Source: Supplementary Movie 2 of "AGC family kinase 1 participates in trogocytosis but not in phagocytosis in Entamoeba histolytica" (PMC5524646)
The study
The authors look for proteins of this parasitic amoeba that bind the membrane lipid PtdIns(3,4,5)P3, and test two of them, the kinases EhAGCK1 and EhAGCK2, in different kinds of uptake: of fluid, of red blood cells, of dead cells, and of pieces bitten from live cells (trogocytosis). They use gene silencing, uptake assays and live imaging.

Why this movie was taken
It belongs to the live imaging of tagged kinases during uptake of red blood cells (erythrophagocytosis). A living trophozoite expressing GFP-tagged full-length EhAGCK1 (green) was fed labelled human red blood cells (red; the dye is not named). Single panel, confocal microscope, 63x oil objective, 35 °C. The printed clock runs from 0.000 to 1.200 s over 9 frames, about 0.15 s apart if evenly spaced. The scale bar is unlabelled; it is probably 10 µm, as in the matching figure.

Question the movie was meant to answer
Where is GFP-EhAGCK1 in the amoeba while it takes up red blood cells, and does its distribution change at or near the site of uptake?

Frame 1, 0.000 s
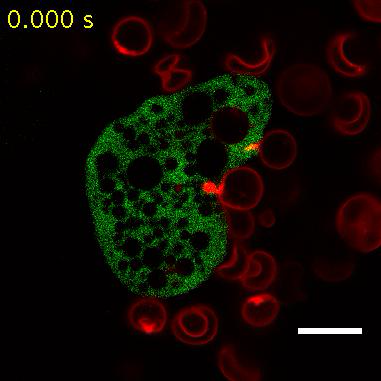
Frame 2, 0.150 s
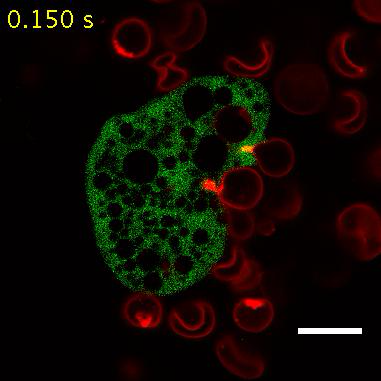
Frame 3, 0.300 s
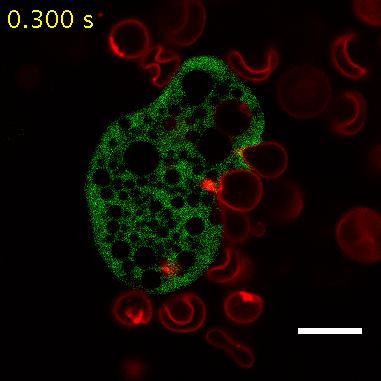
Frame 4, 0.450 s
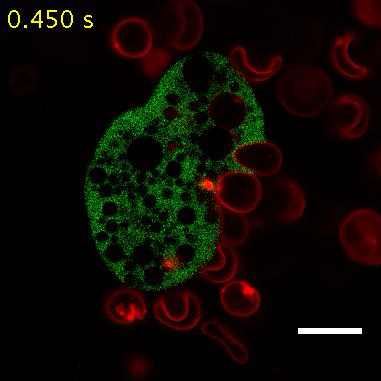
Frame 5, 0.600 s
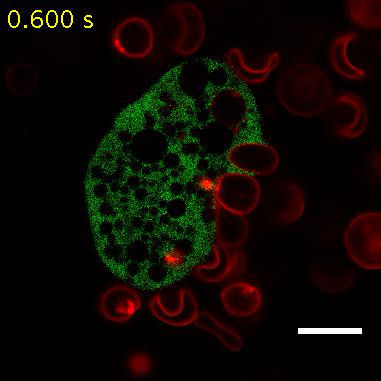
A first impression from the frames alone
One red cell seems to pass from being pinched to being swallowed whole. In frames: the red cell meets a narrow streak, is drawn to a point and then a teardrop, relaxes to a blunt inner end by 0.450 s, slides in as an oval, and is encircled in this plane from 0.900 s. Known: this amoeba can both nibble and engulf prey. Inference: the mode of uptake may be decided after contact, perhaps when a pinch releases or breaks, with the early GFP enrichment lost at that moment. The pinch might instead have tilted out of the optical section.

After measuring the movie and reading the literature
A pinched red cell is swallowed whole
In one filmed event an amoeba holds a red blood cell by a thin bright streak and then wraps the whole cell, but a printed event in the same paper shows such a bright tip still attached during wrapping, so letting go of the pinch is not needed for swallowing.

Two tests the reader's idea needs came out against it, and others cannot be run here. If release of a pinch decides whole-cell uptake, pinches should be gone when cells are wrapped. In Supplementary Fig. 11b a red cell with a bright knob inside the amoeba is wrapped completely by 34.1 s with the knob still attached. If EhAGCK1 marks pinches, the second pinch in this movie should carry it. It does not: green around it is 37-52, below the amoeba mean of 65-70, in all 9 frames. Volumes, many contacts, stiffness and single-contact silencing are untested.

The shape sequence is real in 1 cell. A streak about 2-2.5 um long meets a round red cell in frame 1; the cell is pointed in frame 2, a teardrop in frame 3, blunt in frame 4, oval in frames 5-6, and ringed in this plane from frame 7. Its aspect goes from 1.02 to 1.22 and perimeter from 17.9 to 21.8 um. The streak's bright signal falls from 20,034 to 832 between frames 2 and 4.

Where it went is unknown. The in-plane deficit is 29% with one mask and 11-18% with others, and free cells change as much through focus. Leaving the plane, unfolding and severing all remain.

The green rise is weak. Against nearby dense cytoplasm the streak is 1.07, 1.43 and 0.92 times as bright in frames 1-3. It is not bleed-through, but one frame of one contact cannot show recruitment.

Repeats are lacking: 0 of 3 movies opened show the whole sequence. In Movie 3 one teardrop cell stays held for 10 frames while another is swallowed with no visible pinch. Live CHO tunnels stay tunnels and dead CHO cells show no narrow pinch in 15 frames.

I therefore read the event as a soft red cell gripped at a point and then engulfed, probably one process. That it was pinched and then enclosed is about 0.65 likely; that a mode was decided by release is about 0.12.

The paper prints the frames in Fig. 6a as a phagocytic cup, and its line scans fall after the streak. It says red cell trogocytosis was not clearly detected, while reviewer 3 asked about trogocytosis before phagocytosis. The nearest opened paper shows macrophages switching modes on one vesicle, and states that Entamoeba bites and then fully engulfs dead targets. What remains is one undescribed example in this amoeba, with no mechanism shown.

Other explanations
(1) Streak left the optical section and persisted during wrapping. For: persistence is seen in Supplementary Fig. 11b; section area changes as the streak fades; free cells vary as much in red; authors told reviewers trogocytic tunnels keep shifting plane. Against: smooth point-to-blunt change. 0.4.
(2) Streak unfolded into the cell. For: perimeter and rim brightness rise (52 to 63). Against: the rest of the cell gains 8,000 counts of about 19,800 lost, though focus limits this. 0.3.
(3) Bite severed. For: red deficit of 11-29%; spots at (236,129), (240,124), (244,126) in frames 5-7. Against: deficit within focus variation, no continuous path from streak. 0.2.
(4) Red debris merely touched. For: cell round in frame 1. Against: drawn to a point there in frames 2-3. 0.1.
(1)-(4) are fates or sources of the streak.
(5) Mode switch decided by pinch release (the reader's inference). For: order of events in 1 cell. Against: Fig. 11b, no release; the other two pinches do not convert. 0.12.
(6) Green peak is ordinary dense cytoplasm. For: ratios 1.07 and 0.92 in frames 1 and 3, no peak at other pinch. Against: 1.43 in frame 2. 0.5.

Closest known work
Nearest opened: PMC12716991 (passages): macrophages switch between trogocytosis and phagocytosis of one vesicle as its tension changes; it also states that Entamoeba first kills by trogocytosis and then fully phagocytoses the dead target. Same: both modes on one target. Differs: macrophage, imposed tension. Left as new: one example in the amoeba of a pinched red cell then enclosed, without a tested mechanism.
PMC5524646 (source, opened): same frames, plus the printed knob event; read as plain phagocytosis.
PMC8616307 (passages): modes treated as distinct, EhAGCK1 trogocytosis-only.
PMC4066688 (passages): erythrophagocytosis video; no pinch-to-cup in passages found.
PMC10217974 (opened): nothing relevant found.
PMC4006097 (Ralston 2014): not readable, known only by citation; it may already show this. Older work on target deformability in Entamoeba-like amoebae is memory only; not found.

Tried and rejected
Bleed-through: rejected. Kinase as a general mark of pinches: not supported, 1 of 2 pinches. Loss of red as proof of a bite: rejected, 11-29% depending on mask and within free-cell variation. Severed fragment: no continuous path. Release as a requirement for swallowing: contradicted by 1 printed event. A check green percentiles include the scale bar and are not used; the frame 4 disk in a check lies on the red rim and is not used.

